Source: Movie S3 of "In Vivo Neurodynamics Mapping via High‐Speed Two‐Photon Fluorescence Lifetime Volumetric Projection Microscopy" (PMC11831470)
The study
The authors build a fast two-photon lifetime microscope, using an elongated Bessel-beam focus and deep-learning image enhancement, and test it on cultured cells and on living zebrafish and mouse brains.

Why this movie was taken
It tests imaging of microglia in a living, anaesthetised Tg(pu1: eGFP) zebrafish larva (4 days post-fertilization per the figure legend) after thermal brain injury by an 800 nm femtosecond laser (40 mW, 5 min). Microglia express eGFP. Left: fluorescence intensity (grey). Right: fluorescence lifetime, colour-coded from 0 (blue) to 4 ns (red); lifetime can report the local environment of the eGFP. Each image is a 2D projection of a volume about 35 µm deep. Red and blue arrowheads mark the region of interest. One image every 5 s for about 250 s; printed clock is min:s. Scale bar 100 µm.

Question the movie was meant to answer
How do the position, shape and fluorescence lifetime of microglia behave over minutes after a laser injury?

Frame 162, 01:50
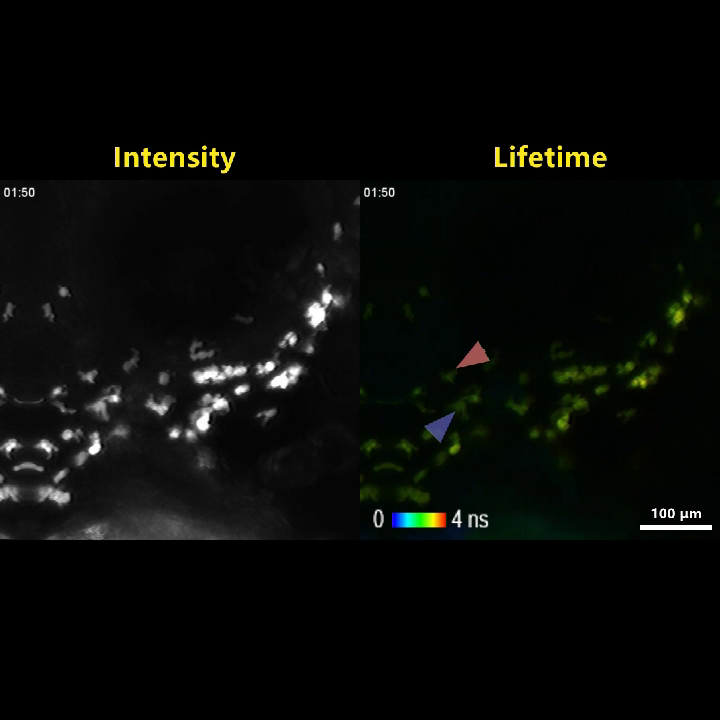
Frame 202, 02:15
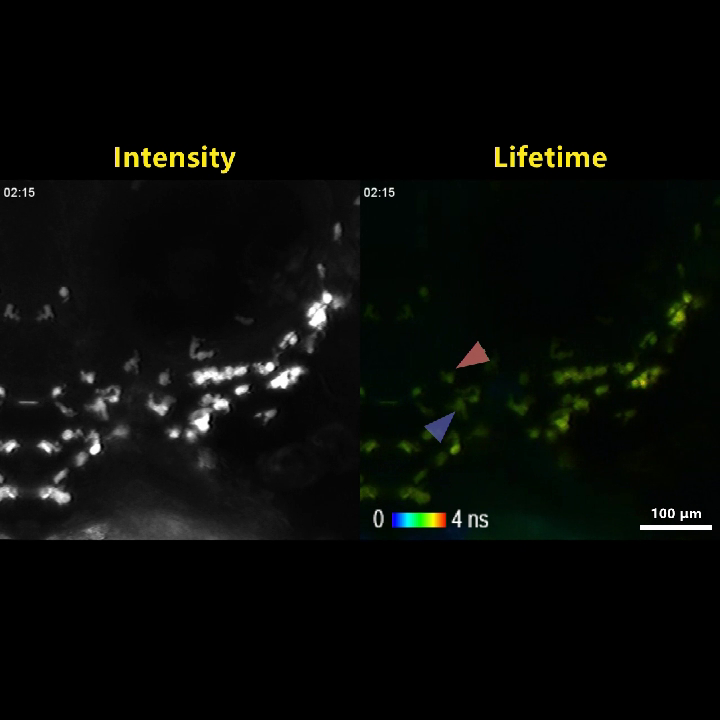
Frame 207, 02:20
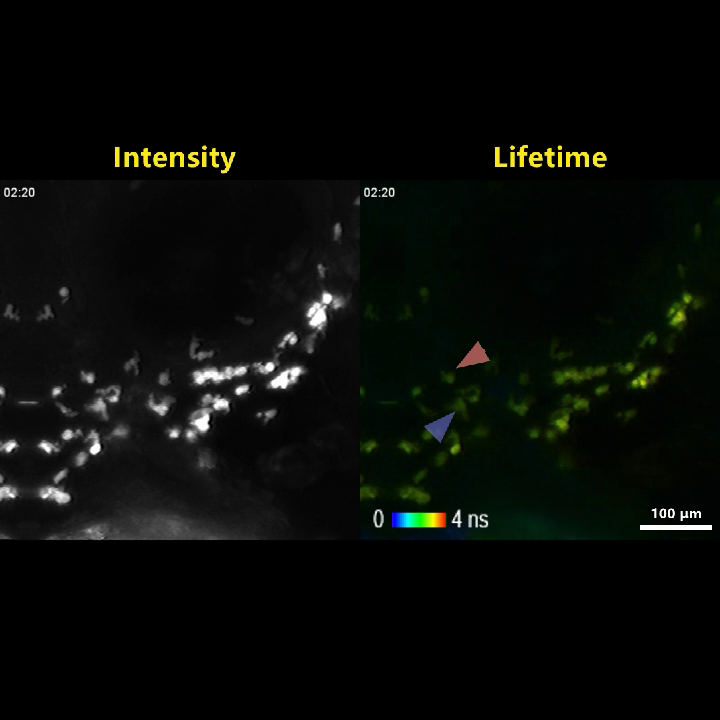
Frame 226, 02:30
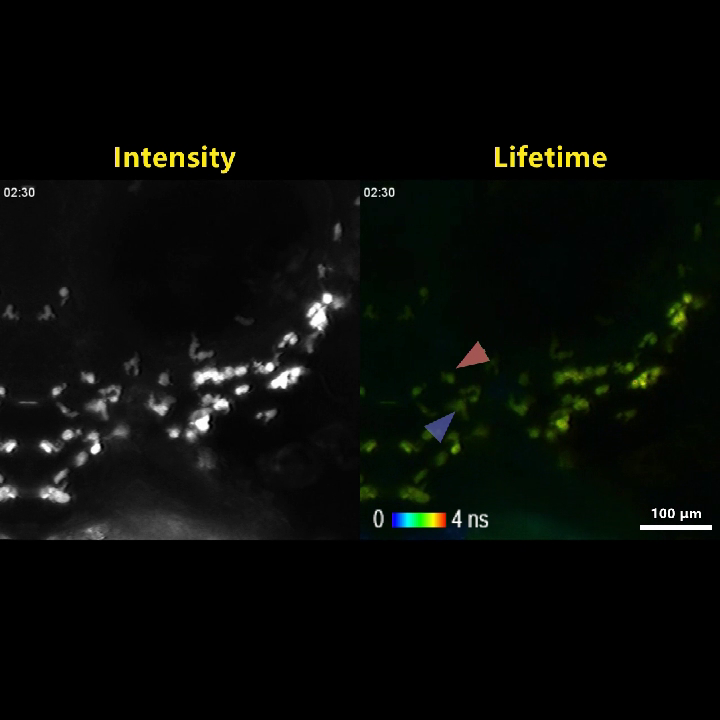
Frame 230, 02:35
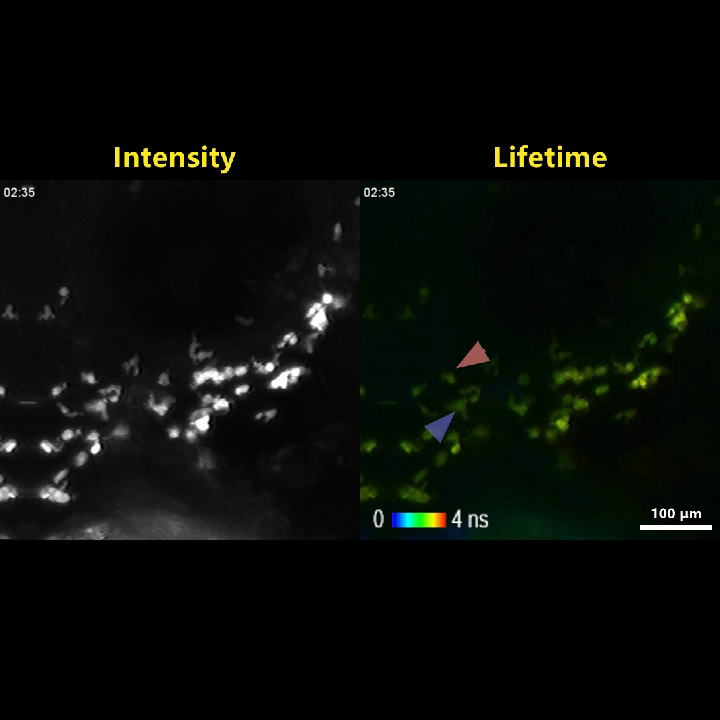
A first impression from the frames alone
An elongated band cell rounds into a compact bright body encircled by dimmer labelled material. Frames: this region begins as a bright rod. A compact, angular bright body is evident by about 02:10, and by 03:20 there is a bright round body with a dimmer partial rim and lobes around it. This persists to the end and stands out in the lifetime panel. My notes did not follow it. Inference: one cell could be rounding before division or death, a neighbour could be wrapping or engulfing a labelled cell, or cells could be overlapping in depth. The dark gap around the body may be exaggerated by image enhancement, which leaves dark rims beside other bright cells.

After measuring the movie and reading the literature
Bright fish immune cell rounds up beside neighbours
In a living zebrafish larva, one very bright immune cell parts from its neighbour and changes from a rod to a ball in projection within about two minutes, but the dim material beside it was partly there from the start and never surrounds it.

No raw stacks or second colour exist here, so depth and cell identity cannot be tested. Within that limit, one bright immune cell in one movie changes from a rod to a compact body, and the claim that labelled material encircles it fails.

The cell begins as one limb of a bent bright object. Its aspect ratio drops smoothly from about 3 to about 1.1, from near one minute to about 02:20-02:40, earlier than the reader placed it. The lifetime panel, largely unclipped, shows the same fall. The bright link to the other limb fades, a reference cell barely moves, and the rounded body still extends processes. Of ten bright components followed, four ended compact, but this was the only one that did so while growing above the display level.

The rim is a one-sided crescent. A dim lobe stands there in the first clean frames. It does strengthen on the upper left, but the share of surrounding angles with signal falls and the right side stays dark. The dark gap on the right also predates rounding. Bright cells undershoot more on the right on average, though only in 34 of 54 object-frames, so I infer, and do not show, a scan-line artefact of the analogue detection.

Two measurements speak against simple contraction. Box brightness relative to other cells rises by a quarter or more, which suits a cell turning end-on or coming into focus. The displayed lifetime rises about 0.1 ns, largest of fourteen regions raw and second once the brightness trend is removed. It is about one pixel standard deviation and has one example, so it remains unproven.

I favour an ordinary shape change beside overlapping neighbours (about 60%), with turning in depth next (22%) and partial wrapping third (10%).

The movie is probably the uninjured control. File s001, not this one, matches the injured fish of Figure 4 and carries the motion tracks named in the S3 caption. The authors describe the control as showing small movements and largely stationary bodies and do not mention this cell.

Zebrafish macrophages are known to pass between elongated and round shapes without injury, and microglia to round within minutes while engulfing. Rounding was not followed in any other movie, though compact bright cells occur in s001.

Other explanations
1. Elongated cell turning end-on, or moving into better focus, in the depth projection, about 22%. For: box brightness rises by roughly a quarter to two fifths; saturated area grows. Against: bridge thins steadily, in-plane processes re-form. Not excluded.
2. Partial engulfment or wrapping by a dim neighbour, about 10%. For: crescent strengthens upper left, small lifetime rise. Against: lobe pre-exists, covered angles fall (0.71 to 0.54), right side open, body still protrusive.
3. Rounding before division, about 3%. Against: no division by the end, processes persist.
4. Rounding before death, about 4%. Against: no fragmentation or dimming; film too short to exclude.
5. Rounding as display artefact, about 1%. Against: same fall in the largely unclipped lifetime panel. Both panels share one scan, so this does not test depth.

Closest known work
PMC8115330 (opened at passages), nearest: uninjured zebrafish embryo macrophages successively adopt round, amoeboid, star-like and elongated shapes. Same: elongated-to-round change in living phagocytes. Differs: vessel region, 48 hpf, frames every minute, membrane label.
PMC4553390 (opened at passages): zebrafish spinal microglia become a round amoeboid body (128.9 from 229.4 um2) within minutes while engulfing a laser-killed neuron. Differs: known cargo and injury.
PMC6855094 (abstract only): wild-type microglia almost immobile, mobile and altered with diseased neurons.
PMC11831470 (source): reports only small movements in the control.
Left as new: only one unexplained example at 5 s steps with a small, unproven lifetime rise.

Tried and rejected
Drift: reference moves about 1.5 px. Threshold: at 200 and 150 the object merges with neighbours early or late, so those series are usable only in part; the lifetime panel was used as the check. Straight-axis kymograph missed the bent bridge, replaced by highest connecting level. My first lifetime comparison set a trend-corrected body value against uncorrected blocks, one of which contained the body; redone like for like in a check, and the rise then ranks first raw and second corrected of 14, so I no longer call it ordinary, only unproven. Green also clips in late frames, though not in frames 296-326 used here. Universal right-side undershoot: rejected, 34 of 54 object-frames. Encirclement: rejected. Left-edge face-like pattern is a mirror about x = 27.5, r = 0.97, away from this cell. Scale uncertain: the 72 px bar makes the field about 500 um, text says 400 um. Searches on lifetime and efferocytosis gave nothing closer.

